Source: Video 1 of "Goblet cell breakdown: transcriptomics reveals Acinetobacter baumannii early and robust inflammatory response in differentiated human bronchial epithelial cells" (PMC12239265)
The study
The authors grow normal human bronchial epithelial (NHBE) cells from one healthy donor on Transwell inserts at an air-liquid interface for about 4 weeks, so that they differentiate into a layer containing ciliated and mucus-secreting goblet cells. They then infect the apical side with the bacterium Acinetobacter baumannii and study the response of the host cells.

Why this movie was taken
It is part of the basic description of the differentiated culture before the infection experiments, so it is presumably uninfected (not stated for the file). Single panel, transmitted light microscope, 10x objective, recorded with a smartphone at 30 frames per second. No fluorescent marker or stain is mentioned; the colours do not report any marker. No scale bar, clock or labels. The dark corners are outside the illuminated field. Framing differs slightly between the first and last frames.

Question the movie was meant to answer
Does the living differentiated culture show any activity at its surface, and if so, of what kind and where?

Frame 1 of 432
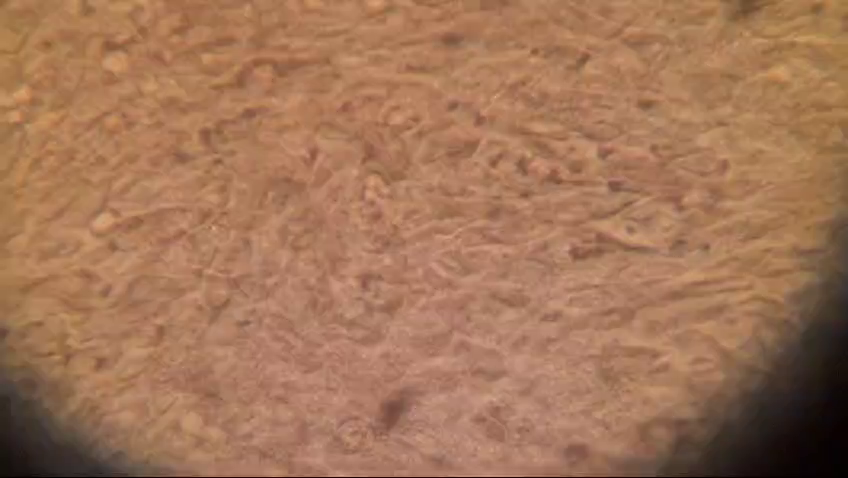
The bronchial epithelium here is a confluent living sheet, grown for about four weeks with medium below and air above. In such cultures, basal cells attached to the membrane give rise to goblet cells, which secrete mucins, and to ciliated cells, each carrying a couple of hundred motile cilia at its apex. Dynein motors slide the microtubule doublets within each cilium, using ATP, so that it bends roughly 10 times a second. Beating cilia move the airway surface liquid and the mucus above it, and in the airway this clears inhaled bacteria such as *Acinetobacter*. The movie asks whether this surface is mechanically active, and where, before any infection.

At this moment the sheet looks continuous, with no bare membrane evident. Its relief is uneven: elongated, streaky contours run side by side in places, among rounded bodies and small dark spots. The streaks may be cell borders, surface folds or mucus strands, and the rounded bodies could be swollen or shed cells or mucus; without a marker, shape alone cannot identify goblet or ciliated cells. Individual cilia are too fine to resolve at 10x, so beating should appear only as rapid local flicker or moving mucus and debris. A single frame cannot show either, so ciliary activity remains untested.

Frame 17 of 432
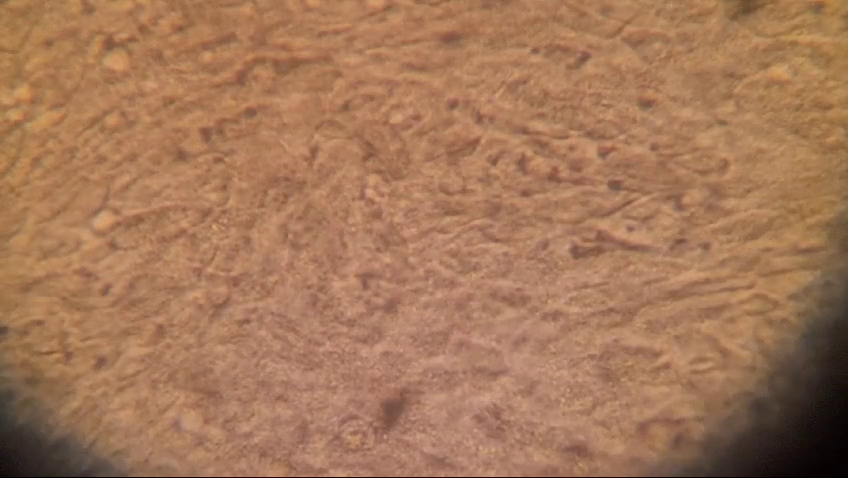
The epithelium is already moving material across its surface, while the cells themselves stay put. Fine grain streams past the pale rounded body and through the central region at roughly a third of the width of the granular body beside the dense clump each second, so it travels about a fifth of that width in this half second. The dark spots and streaky contours keep their places, so the cell layer is not being carried along. Those bodies are probably embedded in it or stuck to it, with the moving grain above them, most likely mucus or debris in the surface fluid.

Beating shows too. A cell-sized patch about four granular-body widths from the dense clump, toward the faint oval outline, flickers from frame to frame far more than its surroundings. Rapid flicker confined to one small spot fits a tuft of cilia. The general sharpening of grain over the first frames is video encoding settling, not a cellular response.

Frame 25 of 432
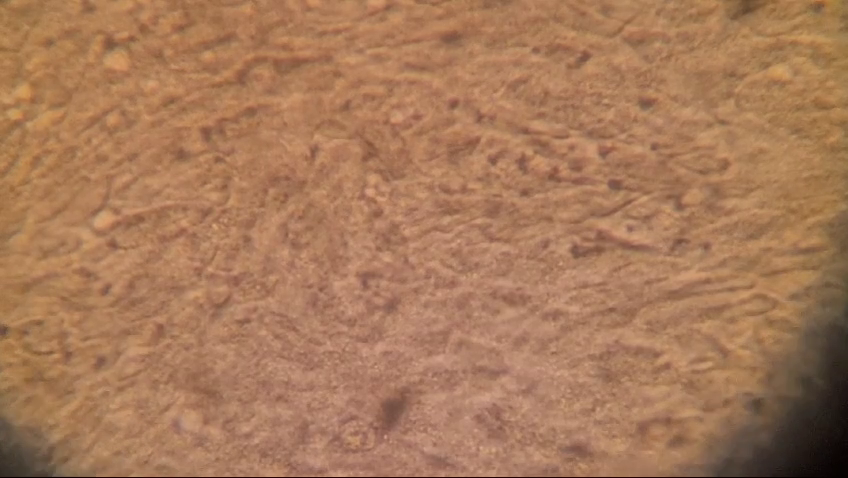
The epithelium keeps its fluid layer moving over this quarter of a second, although the cells stay anchored. The grain in the central region does travel, by about a tenth of a granular-body width, in the same direction as before. The shift is easy to miss because the pale rounded body, dark spots and dense clump form a fixed background that dominates the view. No wave of contraction crosses the layer, as expected for cells joined by junctions and held to a membrane, so the movement belongs to material lying over or beside the cells rather than to the cells.

Two small patches flicker above their surroundings: the one between the dense clump and the faint oval outline, and another near the dark margin, below the closed loop of the parallel contours. A quarter second holds only three or four strokes, too few to give a frequency, but separate active spots on a quiet background are what scattered ciliated cells should look like.

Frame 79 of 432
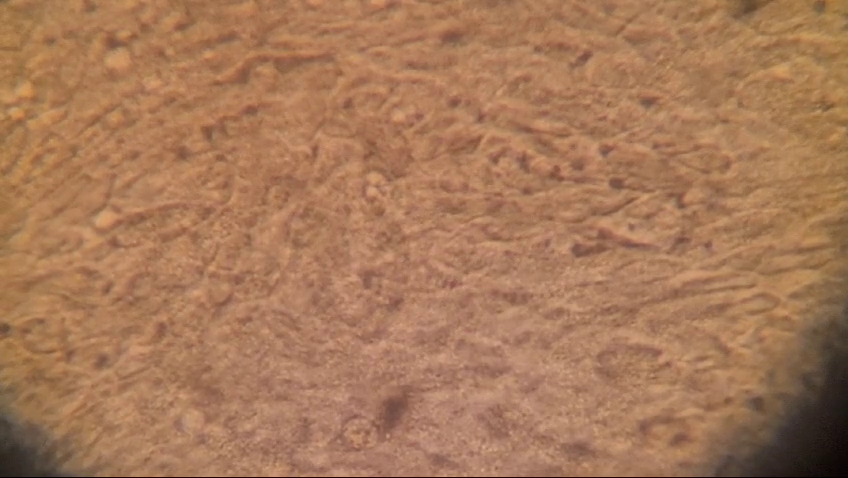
The epithelium carries a broad stream of grain over its surface: in these 1.8 seconds material moves more than half a granular-body width, past the pale rounded body's side of the sheet, through the central region and on across the dark spots. The grain crosses the dark spots without shifting them, so at least two layers are present, fixed cells and a mobile film, probably mucus or surface fluid. Transport of this kind is what mucociliary clearance does in the airway. The speed cannot be given in micrometres without a scale; if the granular body is about 15 micrometres wide, a guess, it is at least 5 micrometres per second.

The patches between the dense clump and the oval outline, and below the closed loop, keep flickering at about 13 to 15 strokes per second. A rhythm limited to spots about half a granular body wide, while neighbouring contours stay steady, fits individual ciliated cells. The region beneath the long contour moves much more slowly, so transport is not uniform.

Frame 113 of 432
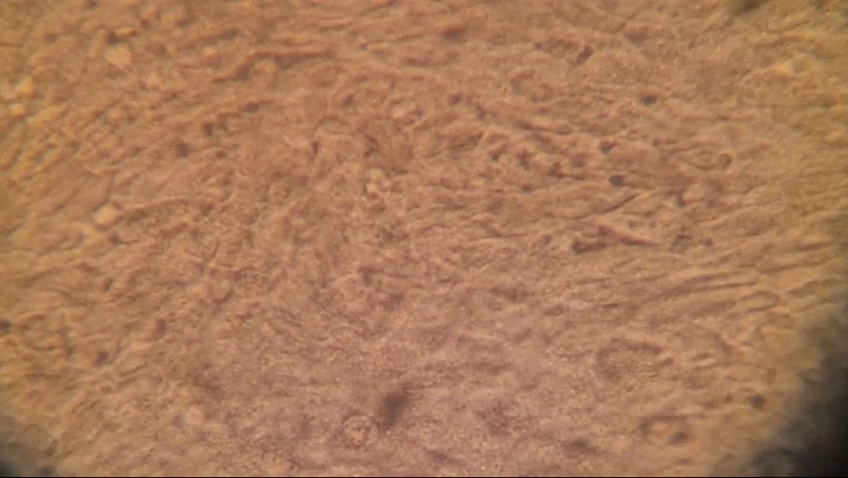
The epithelium holds its shape for another 1.1 seconds while the film above it keeps streaming at about the same speed, so the drive is steady rather than a single pulse. The pale rounded body, the dark spots and the dense clump stay fixed as grain moves past. Movement is not all in one direction: beyond the forked dark structure, grain turns aside and moves toward the faint oval outline at about half the speed of the main stream. Local turning suggests that the cilia underneath push in different directions, or that the film is deflected by slower, stickier areas; individual strokes cannot be resolved to tell these apart. The retreating shadow is a change in illumination or alignment.

The patch between clump and oval outline goes on flickering, and a second one farther along, below the oval outline, now stands out as well. In cultured bronchial epithelium, such tufts can be well separated and still move fluid together (PMC5799192).

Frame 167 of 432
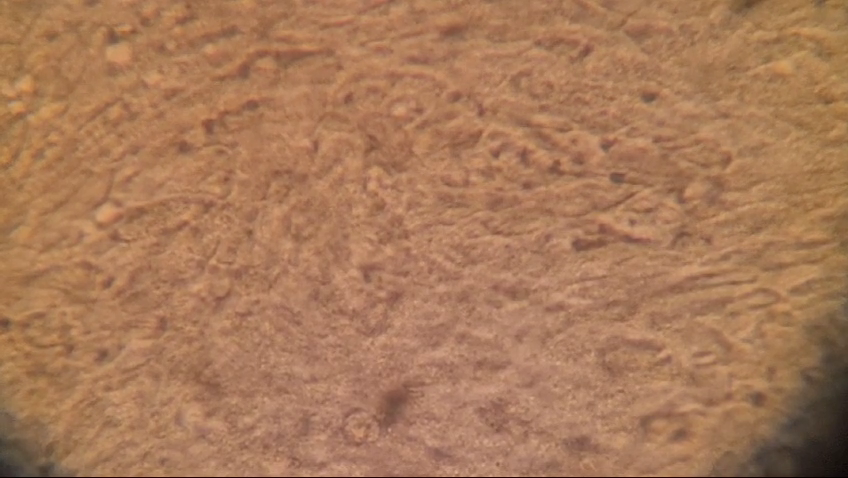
The ciliated patches keep beating through these 1.8 seconds, and the one below the faint oval outline is now clearly active, at about 14 strokes per second. The patch nearer the dense clump runs at about 13. Patches that differ in rate cannot stay in step, which argues against vibration of the stage and fits cells with independent dynein-driven rhythms. At 30 frames per second the record cannot separate 14 strokes per second from 16, or 13 from 17, so true rates may be higher; control bronchial cultures in other work averaged about 18 (PMC5799192).

Around them the surface film still streams past the pale rounded body and over the dark spots, covering more than half a granular-body width in this interval. The parallel contours and their closed loop do not follow it, so they belong to the cell layer or to something stuck to it. Their slight softening comes without displacement and need not be a cell response.

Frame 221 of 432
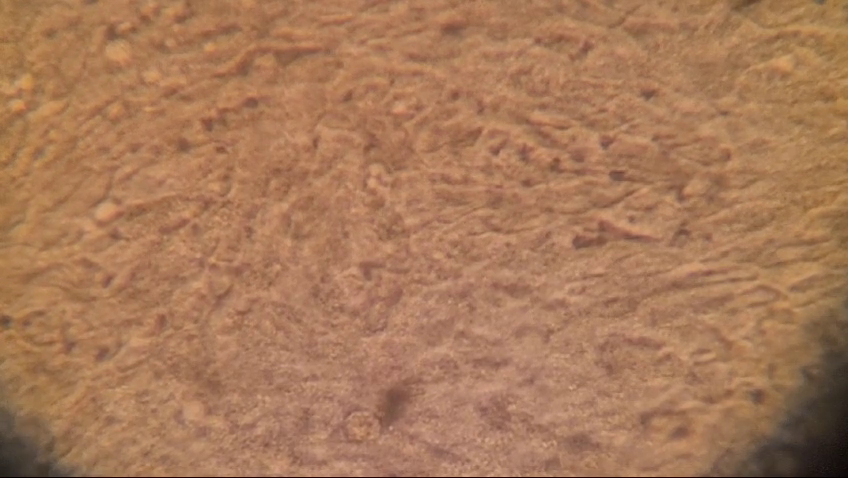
The surface film continues to stream over a stationary epithelium, now for about 7.3 seconds without slowing. The pale rounded body, the dark spots and the forked dark structure keep their positions, and grain slides over them. The grainy strip beneath the long contour is a slow zone: its texture drifts at less than a fifth of the speed of the main stream. Mucus there may be thicker or tethered, or the cells beneath may have few working cilia; the movie does not show which.

The patch between the dense clump and the oval outline beats strongly in this interval, while the one below the oval outline is weaker than before. Beating therefore waxes and wanes from patch to patch, or becomes more and less visible as focus and overlying mucus change. A narrow spot between the parallel contours and the oval outline keeps a slower rhythm of about 10 strokes per second, so ciliated cells here do not share one frequency.

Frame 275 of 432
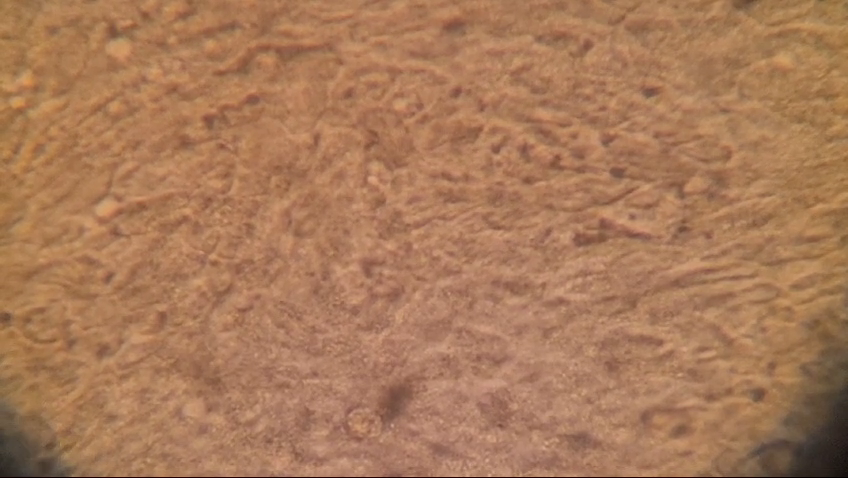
The epithelium drives converging currents as well as a main stream. Near the faint oval outline, grain from the dense clump's side and grain from the dark margin's side move toward each other, while a third current arrives from the forked structure; each moves at roughly 0.1 to 0.15 granular-body widths per second. Opposite directions so close together cannot come from drift of the stage or camera, which would shift everything one way. They suggest cilia with different beat directions under neighbouring parts of the film, though the strokes themselves are not resolved.

The currents meet close to the patch below the oval outline, which beats vigorously in this interval at about 14 strokes per second. In other bronchial cultures, local order in beat direction sets linear and circular flows of many sizes (PMC5799192). The pale rounded body, the dark spots and the parallel contours remain fixed, and the receding shadow at the dark margin only reveals more of the sheet.

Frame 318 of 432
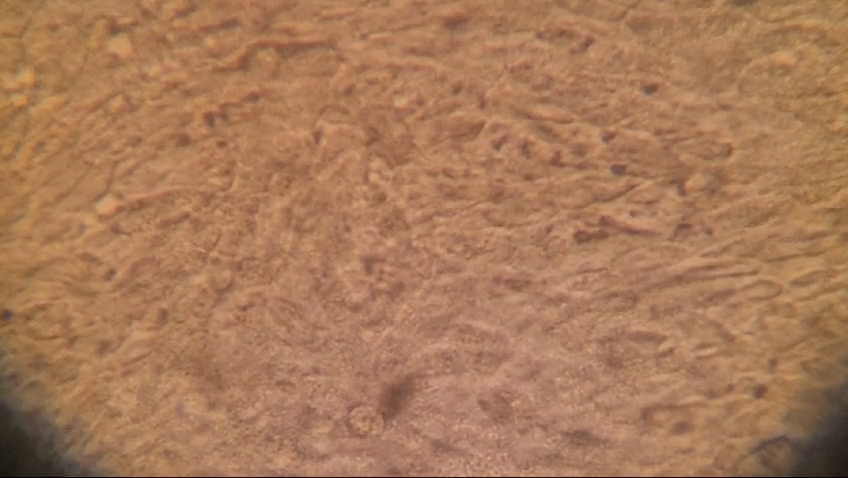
Ciliary beating is at its clearest in these 1.4 seconds: in the patch below the faint oval outline, a small dark tuft changes shape from frame to frame, about 14 times a second, while the contours beside it stay steady. The patch nearer the dense clump beats too, at about 13. The film goes on streaming past the pale rounded body and across the dark spots at about a third of a granular-body width per second, and the fixed dark spots, forked structure and closed loop do not follow.

The dense clump is blurrier than its granular neighbour, so it probably lies at a different height. It is not swept along, yet the granular body has crept slightly toward it since the start. A body that moves much more slowly than the nearby film is probably tethered, by adherent mucus or by contact with the cells, so immobility of large debris does not mean that the cilia are idle.

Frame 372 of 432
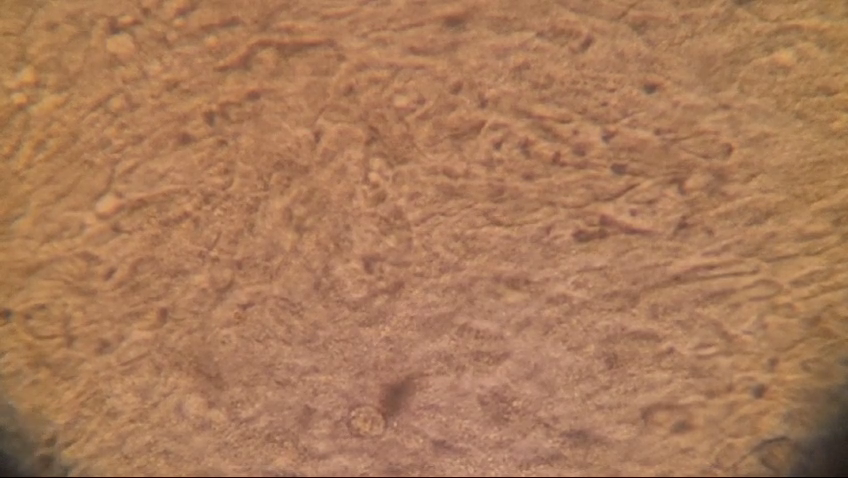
The granular body is being dragged slowly while the film beyond it runs fast. It has crept toward the dense clump by about a fifth of its own width since the start of the movie, together with the bright dot beside it, whereas the clump has hardly moved. If the body is about 15 micrometres across, a guess without a scale bar, that is only about 0.25 micrometres per second, some twenty times slower than the main stream past the pale rounded body. Its clear rim and coarse contents would fit a rounded or shed cell, though shape alone cannot settle it, and strong adhesion to mucus or cells would explain the lag. A small change in viewing angle could add to the shift.

The patch between the clump and the oval outline beats strongly in this interval, so working cilia lie only a few cell widths from nearly stationary debris. The main stream has kept its speed for 12.4 seconds.

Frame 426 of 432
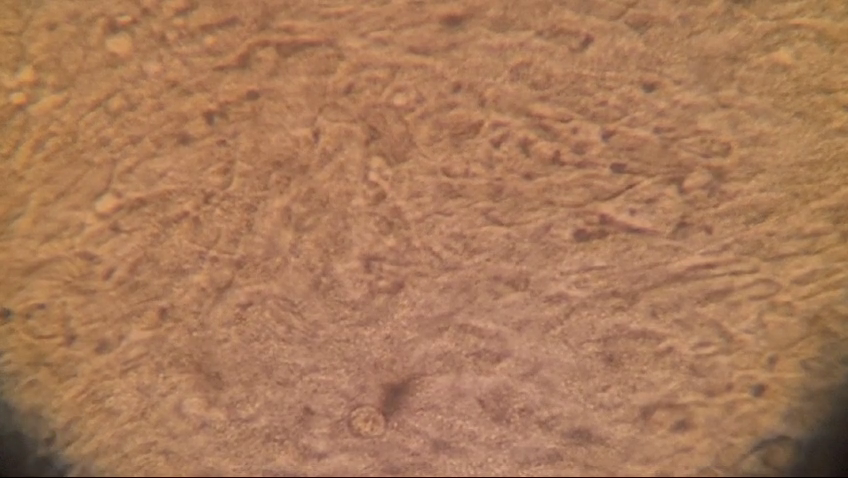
The epithelium keeps beating and transporting over these last 1.8 seconds. Grain still streams past the pale rounded body, across the central region and over the dark spots, and leaves toward the side of the parallel contours. This pattern has held for 14.2 seconds with no clear slowing, so ciliary work and fluid movement are close to steady on this time scale. The two patches beyond the dense clump both flicker strongly, and weaker spots beat on the opposite side of the granular body at nearly 13 strokes per second and near the parallel contours at about 10.

Beating and fast transport do not coincide everywhere. Around the spots beyond the granular body the film barely moves although the cells beat, while the main stream crosses areas where no tuft can be made out. Thick or tethered mucus, or strokes without a shared direction, could hold the first region still; the second may be pulled along by the continuous film, or its cilia may be hidden by moving mucus.

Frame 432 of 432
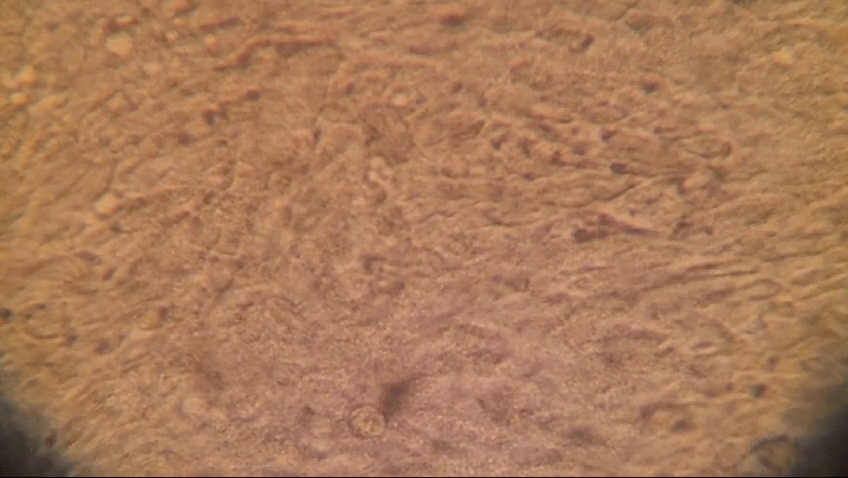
The ciliated patches are still beating in this final 0.2 seconds. Below the faint oval outline the dark tuft changes from frame to frame, and the patch nearer the dense clump flickers well above its surroundings, while the parallel contours, their closed loop and the dark spots stay put. Two or three strokes are too few to measure a rate, but the local flicker matches the earlier seconds. The film also moves on, by less than a tenth of a granular-body width, past the pale rounded body and through the central region.

The surface is therefore mechanically active, with separate beating patches on a stationary cell layer and a film that streams over part of it. That beating drives the stream is the likeliest reading, but it is inferred: the grain could in principle include floating material stirred by convection in the medium below the membrane. Stopping the cilia, or tracking beads on a washed apical surface, would test this, and a faster camera would give true beat rates.

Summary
In an air-liquid culture, goblet cells secrete mucins and ciliated cells beat to move the fluid and mucus above them; basal cells replace both and anchor the sheet. Over 14.4 seconds this epithelium stays anchored, but its surface is active. Cell-sized patches flicker rhythmically at about 10 to 14 strokes per second, as tufts of beating cilia should. A film of fine grain, probably mucus or debris in surface fluid, streams past the pale rounded body, through the central region and across the dark spots at about a third of a granular-body width per second or more, with little change in speed from the first second to the last. Slower currents turn and converge near the faint oval outline. The pale rounded body, dark spots, forked structure and parallel contours do not follow the stream; their common slow shift is stage or camera drift.

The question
Yes, the living culture shows activity, of two kinds. The first is local beating: beyond the dense clump toward the oval outline (about 13 per second), below the oval outline (about 14, clearest around frame 318), near the dark margin below the closed loop (about 14), between the parallel contours and the oval outline (about 10), and on the opposite side of the granular body (nearly 13). These spots do not share one rate, and their flicker does not follow camera shake. Because the camera takes 30 frames per second, true rates could be mirrored above 15 (14 could be 16, and 10 could be 20); control bronchial cultures averaged about 18 elsewhere (PMC5799192). The second is transport: about half of the field moves faster than 0.15 granular-body widths per second. Speeds are approximate, and there is no scale bar. That cilia drive the stream is inferred, and cell identity is not stained.

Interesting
First, beating and transport do not match everywhere. The film barely moves around the beating spots beyond the granular body, yet streams across areas with no visible tuft. I am confident of the mismatch, not its cause. Thick mucus, disordered stroke directions or hidden cilia could explain it. High-speed imaging of stroke direction with beads, before and after washing, would separate these.

Second, opposite currents meet near the patch below the oval outline. Confidence in the directions is good, since drift would move everything one way. They may reflect neighbouring domains of differently oriented cilia, as reported in other cultures (PMC5799192). Mapping basal-foot polarity or beat direction there would test this.

Third, the granular body and the bright dot beside it creep about a quarter of a body width relative to the sheet, while the dense clump hardly moves. It might be a shed cell tethered in mucus; confidence in identity is low, and a change in viewing angle could contribute. A viability dye and focal stacks would test this.

